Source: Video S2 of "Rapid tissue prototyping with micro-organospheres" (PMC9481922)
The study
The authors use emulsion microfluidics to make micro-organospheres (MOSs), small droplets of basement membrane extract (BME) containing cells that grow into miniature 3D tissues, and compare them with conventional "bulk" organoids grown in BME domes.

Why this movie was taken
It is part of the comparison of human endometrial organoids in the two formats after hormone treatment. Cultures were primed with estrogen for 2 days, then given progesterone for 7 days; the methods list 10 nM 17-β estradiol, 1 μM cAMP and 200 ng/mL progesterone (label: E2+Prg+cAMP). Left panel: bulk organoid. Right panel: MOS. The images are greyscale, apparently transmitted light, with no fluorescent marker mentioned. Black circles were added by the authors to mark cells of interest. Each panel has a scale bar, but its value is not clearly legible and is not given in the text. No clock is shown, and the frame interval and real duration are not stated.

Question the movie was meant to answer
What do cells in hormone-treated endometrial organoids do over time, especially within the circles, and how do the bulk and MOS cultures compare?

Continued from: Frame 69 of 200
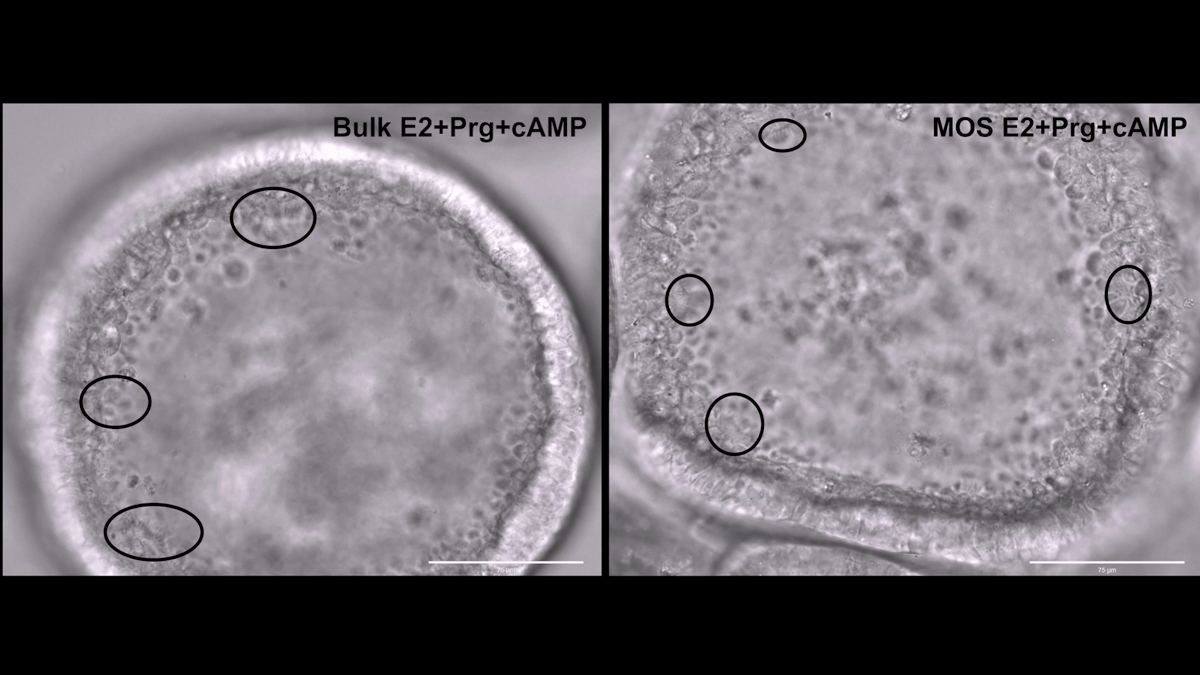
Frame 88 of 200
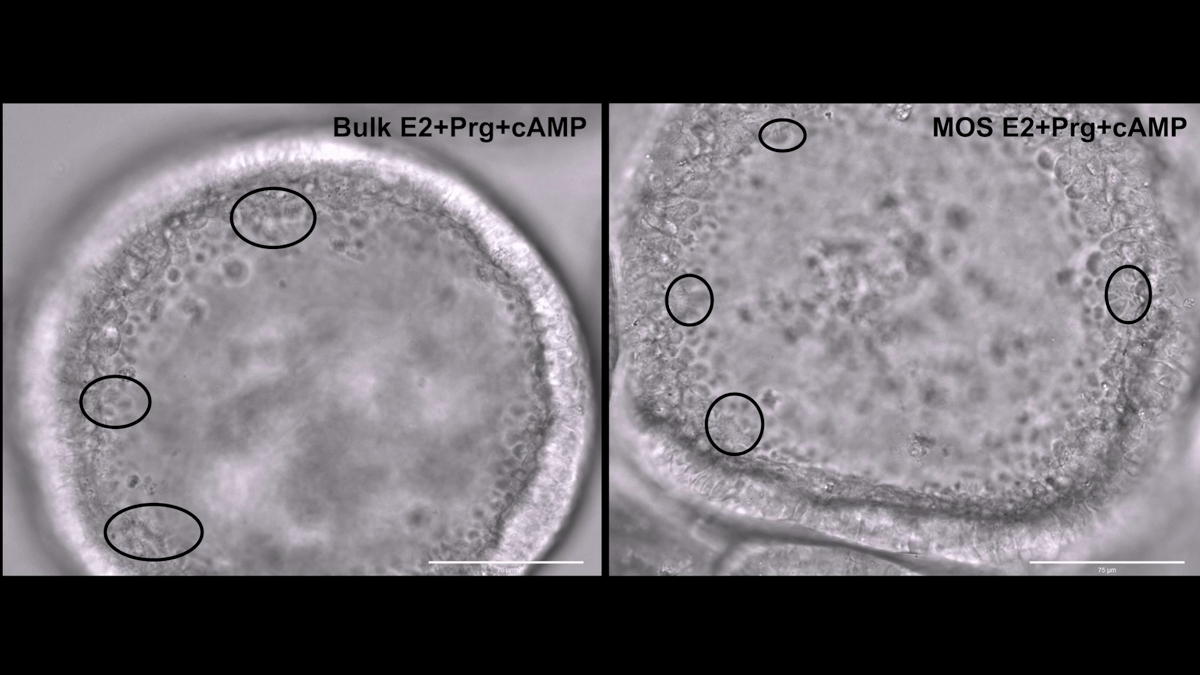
Both cultures remain structurally quiet over this longer stretch while their cilia keep moving. In the MOS circle farthest from the bulk culture, the short lines beside the rounded cell change layout at each new view, whereas the pale polygonal borders converging next to them do not. The tuft on the flattened wall and, more weakly, a comb of lines in the circle opposite that wall also move above fixed bases. In the bulk, both fringes in the circle closest to the MOS change posture, so the same behaviour is present in both formats.

The finely stippled patch farther along the MOS wall keeps its position and texture. Anchored basal bodies would do that, but so could crowded secretory granules, so its identity stays open; exposed beating cilia are less likely.

Cells keep their neighbours, apical bulges stay attached, and luminal bodies hold their places, so there is still no visible secretory release, shedding or net fluid transport.

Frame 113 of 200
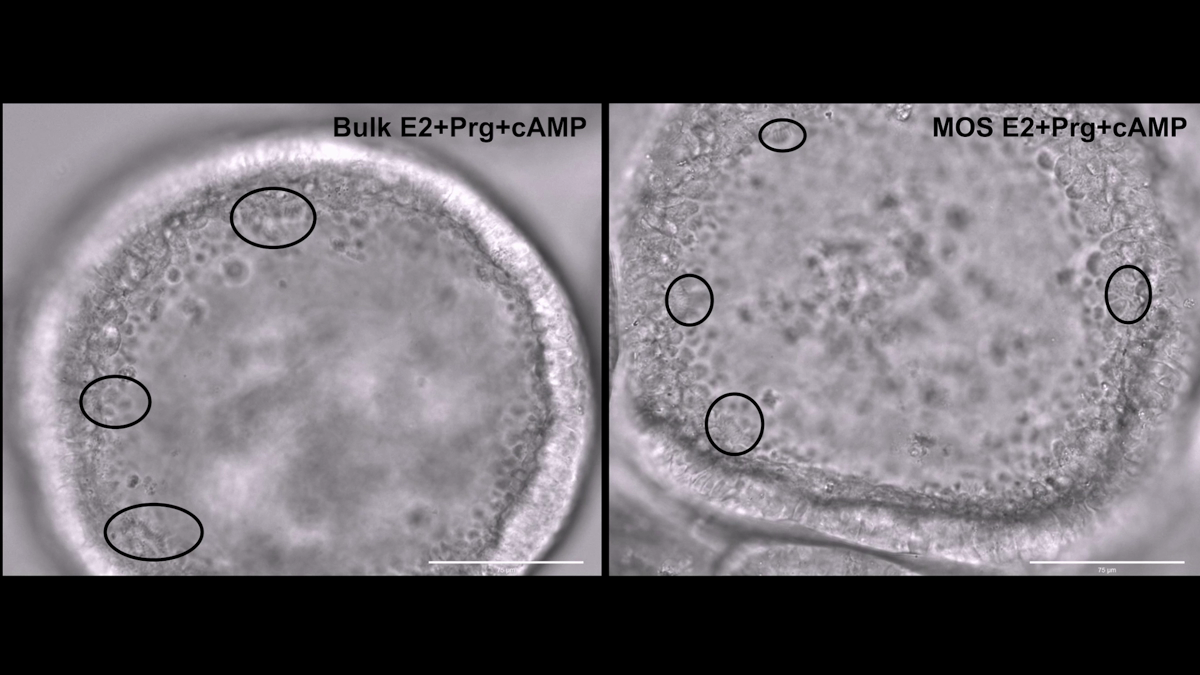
The bulk cilia show two different behaviours over these 25 frames. In the circle closest to the MOS, both fringes change posture from view to view. In the circle farthest from the MOS, the lined patch instead holds one appearance from about frame 93 to 109 and then switches to another. Separate bulk cells therefore move their cilia independently, although sampling a fast beat at nearly its own rate could also make one site look slow.

The MOS tuft farthest from the bulk culture remains the most active site there, and the tuft on the flattened wall and the comb in the circle opposite it move less strongly. The fan in the middle circle on the side nearest the bulk culture keeps its outline and changes no more than unmarked wall.

In the bulk wall facing the MOS, tall cells keep their lateral striations, and one small patch near the luminal side is finely stippled throughout. It does not move, so it more likely holds granules or basal bodies than exposed cilia, much like the stippled MOS patch. Neither epithelium remodels, and luminal bodies stay in place.

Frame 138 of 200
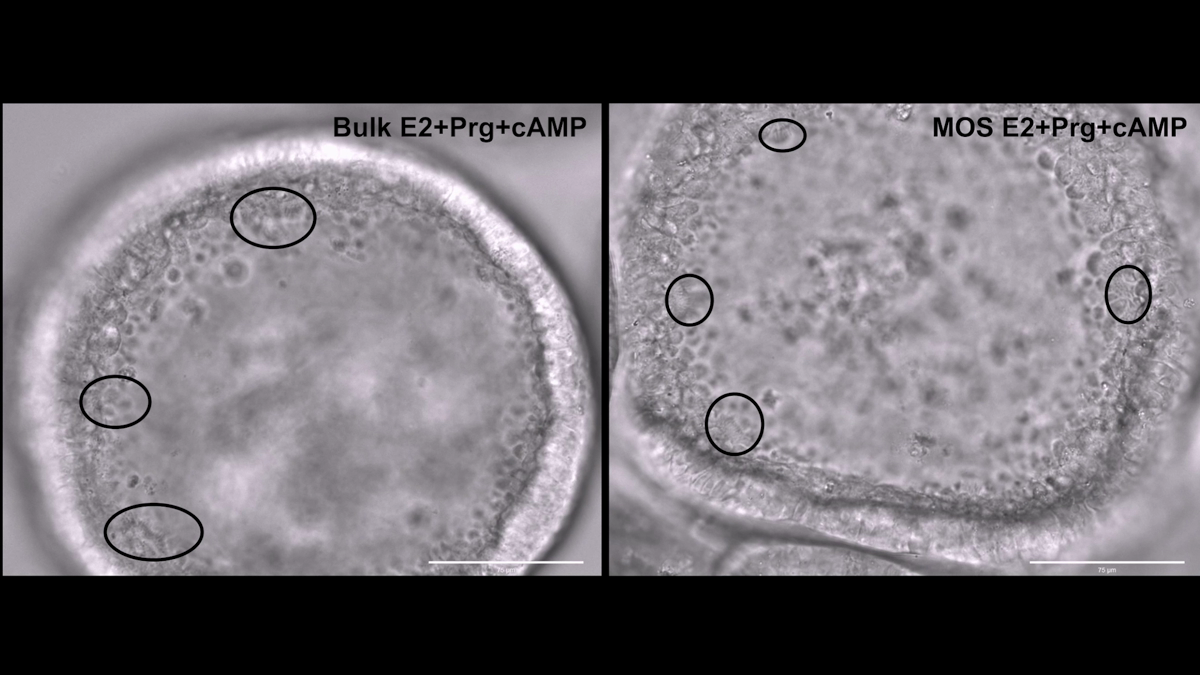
Ciliary movement now recurs with a rhythm in both cultures. The bulk fringe in the circle closest to the MOS comes back to a similar posture about every 16 frames. In the MOS circle opposite the flattened wall, fine lines hanging from one apex into the lumen shift along it and return about every 20 frames. Recurrence at fixed bases, without a lasting trend, is what beating gives; growth, secretion or drift should progress. These intervals need not be the true beat, because cilia beating faster than the sampling can appear slowed.

The MOS tuft farthest from the bulk culture moves most strongly of all. The two circled sites nearest the bulk culture, one a fan and one a striated patch, still look ciliated but change scarcely more than unmarked wall, so they add little to the evidence for motility.

Elsewhere both epithelia and their luminal contents are unchanged.

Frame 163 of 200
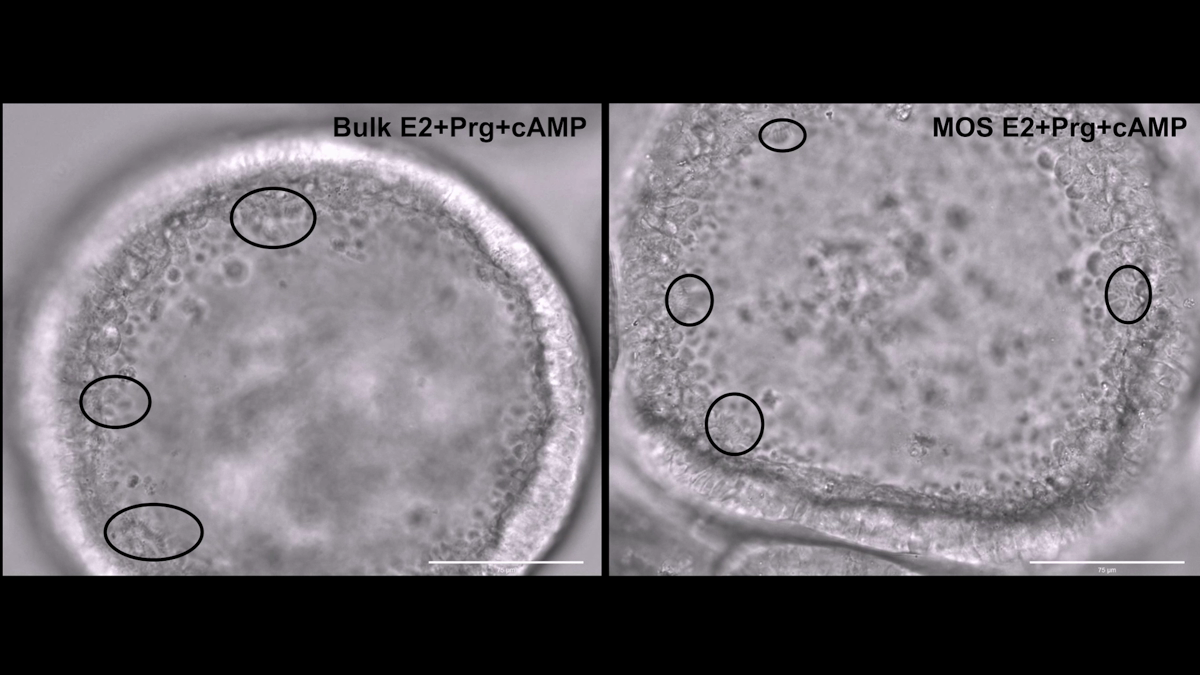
Cilia continue to beat in the MOS circle farthest from the bulk culture, where the short lines beside the rounded cell change layout in every new view. The pale strands that stay sharp and fixed there are cell borders, so their crispness says nothing against ciliary motion. The moving lines are themselves resolved individually; a cilium beating several times per second would sweep micrometres within tens of milliseconds, so either the exposures are short or these cilia beat slowly.

In the bulk circle closest to the MOS, the fringe again tends to recur about every 16 frames, and the other bulk circles move more weakly. Both formats thus keep ciliated cells active at once.

The two circled MOS sites nearest the bulk culture add no clear movement, and the stippled patch along the far wall keeps its grain. Luminal bodies and apical bulges in both cultures stay in place, showing no flow or release.

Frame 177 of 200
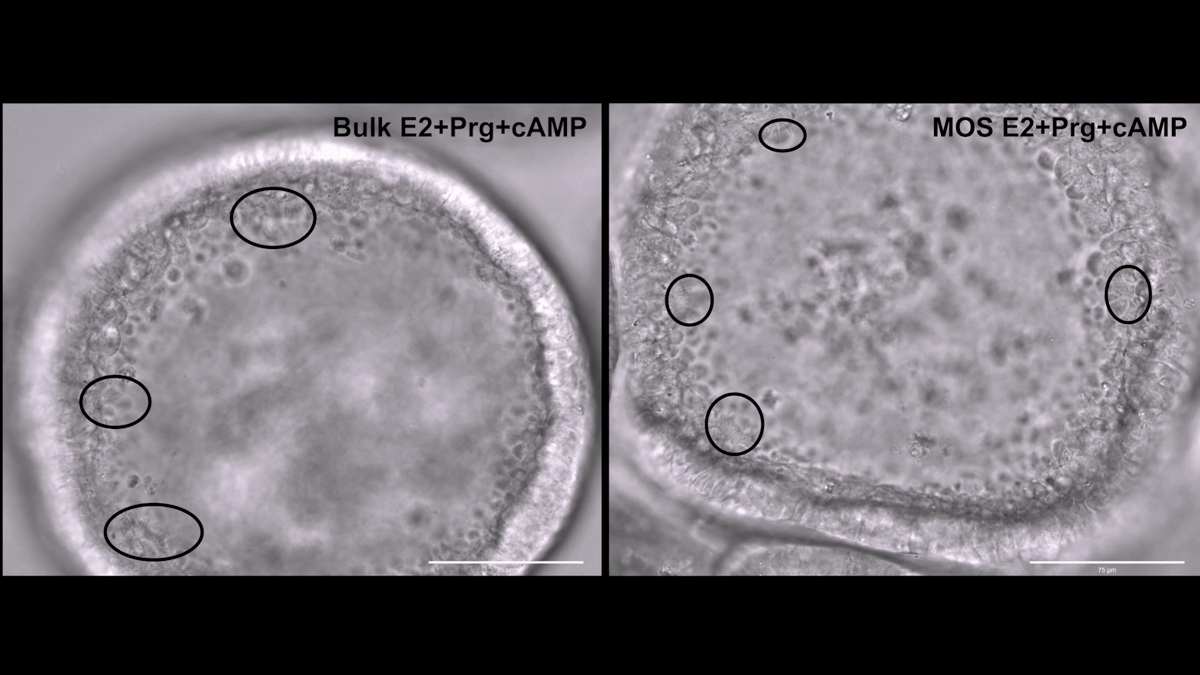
Cilia stay active in both cultures over these 14 frames, while the surrounding epithelium does not change. In the MOS circle farthest from the bulk culture, the short lines beside the rounded cell keep changing posture against fixed cell borders. In the bulk circle closest to the MOS the main fringe also moves, and the patch in the bulk circle farthest from the MOS shifts more slowly. The stippled patch farther along the MOS wall holds its place.

A small, granule-filled body lies at the basal margin of the MOS wall near that far circle, and also stays put. It is probably a vacuole or a fragment of a dying cell held in the epithelium or against the matrix, since a free particle in the lumen would not sit there. It shows neither expulsion into the lumen nor breakdown.

Stable cell contacts and stationary luminal contents beside moving cilia indicate intact tissue in which beating produces no detectable transport over this interval.

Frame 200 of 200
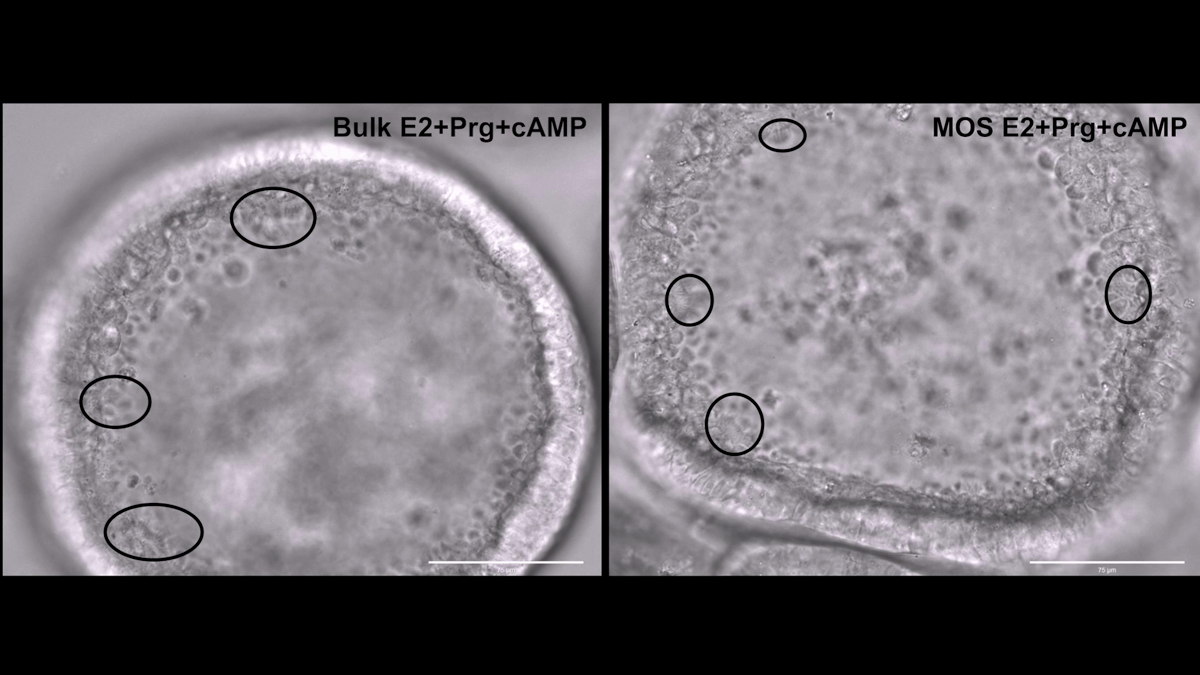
Both epithelia end the recording intact and with cilia still beating. The fringe in the bulk circle closest to the MOS again returns to a similar posture about every 16 frames, and the comb in the MOS circle opposite the flattened wall about every 20. The tuft in the MOS circle farthest from the bulk culture, and the uncircled one on the flattened wall, keep changing posture over fixed bases. The fan and striated patch in the two MOS circles nearest the bulk culture look ciliated but do not move convincingly.

Cells keep their neighbours, and neither culture visibly divides, extrudes a cell or releases a bleb. The missing divisions say little about duration, because progesterone restrains epithelial proliferation in the endometrium. The fixed apical bulges and luminal grains fit a short recording better.

Both formats therefore support a hollow epithelium with secretory-like features and motile cilia under this hormone regime. The authors' circles mark these ciliated cells. True beat frequency, and any difference in it between formats, cannot be read without the frame interval.

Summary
Each organoid is a closed cyst of polarised endometrial epithelium, its basal side probably facing the matrix and its apical side the lumen. From other work, estrogen alone can induce ciliary differentiation, whereas secretory differentiation needs added progesterone (PMC8648563). Both cultures had a gland-like architecture from frame 1: tall wall cells, rounded apical profiles and cloudy or granular luminal material, probably secretion and debris.

Cilia moved in both cultures. In the bulk, the strongest fast motion lay inside the authors' circles: two comb-like fringes in the circle closest to the MOS, a lined patch in the circle farthest from it, and weaker change along a fringe in the largest circle. In the MOS, the strongest motion was a tuft in the circle farthest from the bulk culture (visible from frame 5, reversing over frames 25–37). A comb in the circle opposite the flattened wall and an uncircled tuft on that wall also moved. Around them, from frame 1 to 200, cells kept their neighbours, apical bulges stayed attached and luminal bodies held their places, so I saw no division, shedding, secretory release or net flow.

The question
The circled cells are best explained as ciliated cells, and at least some are beating in both formats. Postures change and return at fixed apical bases: the main bulk fringe has one layout at frames 9 and 21 and another at 5, 13 and 25, and later recurs about every 16 frames; the MOS comb recurs about every 20. These changes are two to four times those of unmarked wall at the strongest sites. Two MOS circles nearest the bulk culture show cilia-like lines but little motion beyond the wall's. The fixed branching strands in the far MOS circle are cell borders beside the moving tuft. The movie therefore shows that hormone-treated MOSs, like bulk organoids, form motile cilia. It does not rank the formats: only one organoid of each is shown, focus differs between sites, and the interval is unknown. Each image is held for about four frames, leaving about 50 distinct views, so the apparent rhythms may be slowed versions of a faster beat.

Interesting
First, granules in the MOS lumen keep their place to within about 0.1–0.2 µm although cilia beat on the nearby wall. They may be held in mucus-like secretion, which would also explain the absence of flow. I am moderately unsure, because a very short recording would look similar. Timed bead microrheology and mucin staining would test this.

Second, finely stippled patches occur in the MOS wall (frame 37) and the bulk wall (frame 113), and neither moves. That favours basal bodies or secretory granules below the membrane over exposed cilia; confidence between those two is low. Staining for acetylated tubulin, a basal-body marker such as centrin, and a secretory protein such as PAEP would separate them.

Third, ciliated patches in the same organoid do not share a rhythm: one bulk fringe recurs about every 16 frames, while the patch in another circle holds a posture for several views and then switches. The cells may beat independently, which would also weaken net flow, but undersampling could create such differences. Too low a frame rate is known to distort measured ciliary beat frequency (PMC9178357). Imaging at 150 frames per second or more would settle it, and could show whether progesterone slows these cilia as it does in mouse fallopian tube (PMC3651731).

